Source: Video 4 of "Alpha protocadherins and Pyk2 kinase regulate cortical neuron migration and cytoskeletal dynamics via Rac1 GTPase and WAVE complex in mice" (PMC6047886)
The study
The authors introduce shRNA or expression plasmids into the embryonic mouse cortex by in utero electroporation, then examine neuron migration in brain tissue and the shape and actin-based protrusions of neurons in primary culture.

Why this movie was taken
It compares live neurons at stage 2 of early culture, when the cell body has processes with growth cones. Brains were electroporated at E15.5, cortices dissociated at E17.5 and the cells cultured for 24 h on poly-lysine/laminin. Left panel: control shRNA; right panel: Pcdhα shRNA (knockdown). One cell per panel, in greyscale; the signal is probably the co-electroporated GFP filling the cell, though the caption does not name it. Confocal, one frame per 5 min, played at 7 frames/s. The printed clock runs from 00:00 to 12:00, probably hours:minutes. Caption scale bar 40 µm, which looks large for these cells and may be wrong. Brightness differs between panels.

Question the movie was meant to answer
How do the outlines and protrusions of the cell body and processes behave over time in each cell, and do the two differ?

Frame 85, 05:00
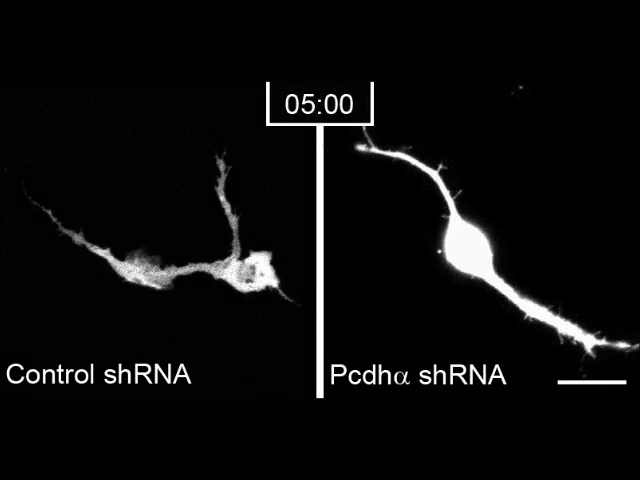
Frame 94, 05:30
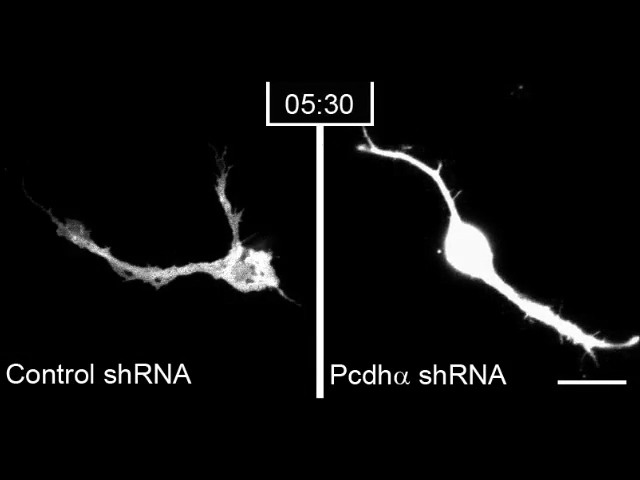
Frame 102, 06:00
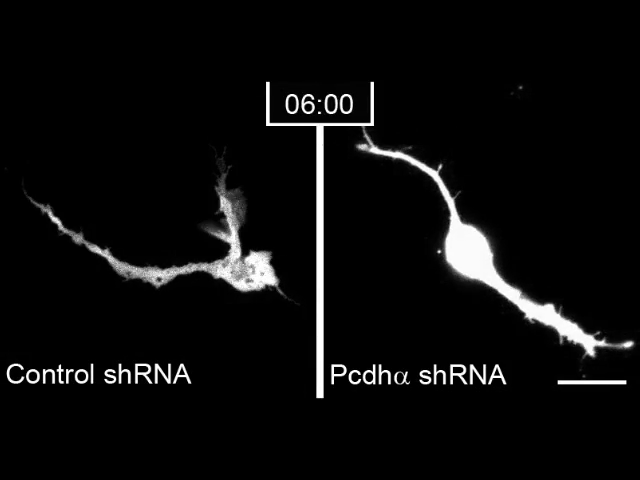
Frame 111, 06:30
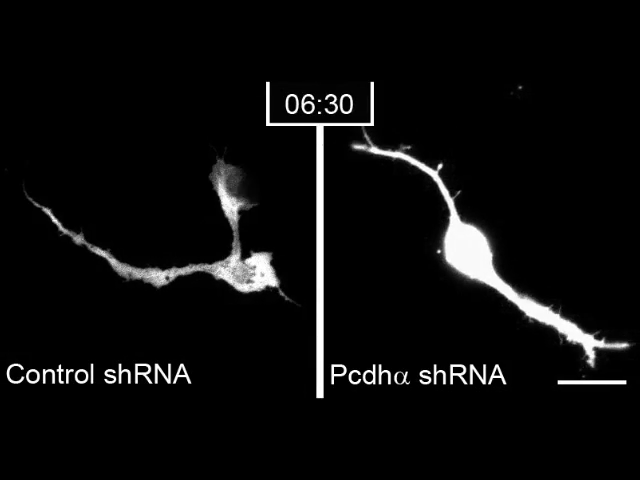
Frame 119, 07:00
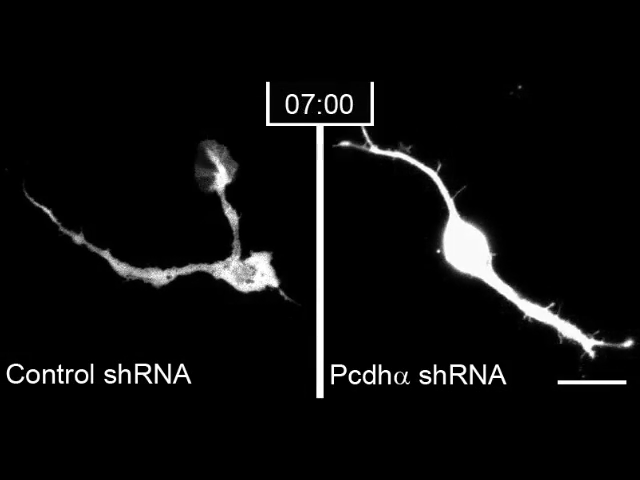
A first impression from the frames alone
One protrusive zone crosses the cell body, stays at one tip for hours, then leaves. Frames: veils leave the inner long process at 05:00-05:15, appear on the cell body at 05:30, spread on the shorter shaft at 06:00 and reach its tip by 06:30-07:00. Sheet activity stays there until about 11:00, then appears on the shaft (11:15), in the angle between the processes (11:30) and on the long process (12:00). Known: growth-cone-like actin waves usually start near the cell body and run outward. Inference: the zone may hop between processes through the cell body, with the shorter tip capturing it while the long process's fans (03:45-04:15) were released. This would be exploration by one roaming growth-cone-like state. Coincident bursts are possible: two sites are active at 05:15-05:30 and three at 12:00.

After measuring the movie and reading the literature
A ruffling zone switches between a neuron's processes
In one young control neuron, the thin sheet-like ruffling sat mostly at one place at a time: it wandered along the long process for five hours, was near the cell body around the time it switched, spent about five hours on the short process, then reappeared near the cell body as it broke up.

First the limits: this is one cell with one complete switch, imaged every 15 min on its clock with what is probably a GFP fill. Whether anything physically crossed the cell body cannot be tested here.

Young cortical neurons put out thin ruffling sheets from their processes. In this control cell one place held at least nine tenths of the sheet area in 40 of 49 images, and that place moved. For about five hours it wandered both ways along the long process. Between 04:15 and 05:30 the zone I followed went inward, ending as a faint veil on the cell body. At 05:45 there was no clear veil. Sheets then stood low on the short process at 06:00 and climbed to its tip by 07:00. They stayed until 11:00, then appeared on the shaft, in the angle between the processes and, at 12:00, on three processes together. The first reader's sequence is right, but the end is a dispersal and single-site behaviour has exceptions: 11 of 49 images hold two or more zones.

Is it coincidence? Steps are smaller than when images are shuffled within each phase, and soma-side veils cluster at the switches, though 3 of 49 circular shifts do as well. The inward trip before the transfer was the deepest of 21 images, and the short-process zone was likewise furthest in just before it left. Against this, three earlier inward trips led to no transfer, so only 1 of 4 did, and a second zone was active on the long process while the veil lay at the cell body. Random bursts fit poorly; a linked switch is likely; one continuous zone is a minority reading.

The knockdown cell has almost no sheets by the same measure, so it says nothing about transfer. The stage 1 control ruffles at several sites, and fixed controls show sheets or actin-rich tips on more than one process.

The paper prints this cell hourly to 7 h, with arrowheads passing from the long to the short process, but describes only extension and retraction. The nearest known work (PMC13538037) has waves leaving the cell body into one neurite at a time, with inward waves in 1 of 19 controls. What remains as new is an inward leg followed by an outward leg elsewhere, seen once. I rate it a new case of a known kind.

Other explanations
1) An ordinary soma-born wave enters the short process while the long-process zone dies or runs out separately: 0.45, overlapping the best explanation, because such waves may be coordinated. For: the usual outward behaviour in the literature, the 05:45 gap, the second long-process zone at 05:15-05:30, and 3 of 4 inward excursions without transfer. Against: the ordered inward positions from 04:15 to 05:30. 2) Fully independent bursts at random sites: 0.12. Against: step-shuffle and soma-region timing, weakened by n = 1 cell. 3) Aliasing of fast waves: 0.1. Published 2-3 um/min waves would run roughly a process length per image and scatter; positions persist instead. Apparent speed is 0.28, 0.56 or 1.11 um/min for a 10, 20 or 40 um bar; if the true interval were the captioned 5 min it would triple and overlap ordinary waves. 4) Focus, drift, display or splicing: below 0.03. Stable soma, background subtracted, same sheets in the printed stills.

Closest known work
Nearest: PMC13538037 (Nature 2026; opened in part). In unpolarized neurons a soma-born actin wave enters a single neurite and only one neurite extends at a time. Inward waves: 1 of 19 vehicle-perfused controls, 14 of 25 with Arp2/3 blocked locally at the soma, where they dissipated. Same: one-process-at-a-time activity organised through the soma. Left as new: an apparent inward leg in an unperturbed cell followed by an outward leg in another process, seen once. PMC4805541 (opened in part): waves enter different neurites stochastically, nearly exclusively outward, 2-3 um/min, visible with a membrane marker; a kinesin-1 motor domain switches between neurites via the cell body. Differs: here the sheet zone itself appears to make the trip, more slowly on the printed clock. PMC5741660 (opened in part): growth-cone-like waves, mainly outward, 2-3 um/min. PMC5372798: soma-to-tip waves. PMC12457675: actin foci in neurites; no transfer in the passages read.

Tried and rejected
Repeated frames, drift, display scaling and background steps were checked and do not explain the pattern. 'Only one zone' as a rule was rejected: 11 of 49 images have two or more zones. 'Coming inward leads to transfer' was rejected as a rule: 1 of 4 excursions. The Spearman correlation (-0.81) was set aside because the two long phases are autocorrelated; circular shifts give 3 of 49 for overlap and for soma timing. A permutation test for the rising inward run (p=0.042 for 4 positions, 0.008 for 5) was not relied on, since it ignores autocorrelation and was chosen afterwards. The knockdown cell cannot test transfer: almost no sheets, saturated display. Video 3 is not a replicate: different stage, several sites. Eight literature searches found no report of inward-then-outward transfer in the reachable papers.

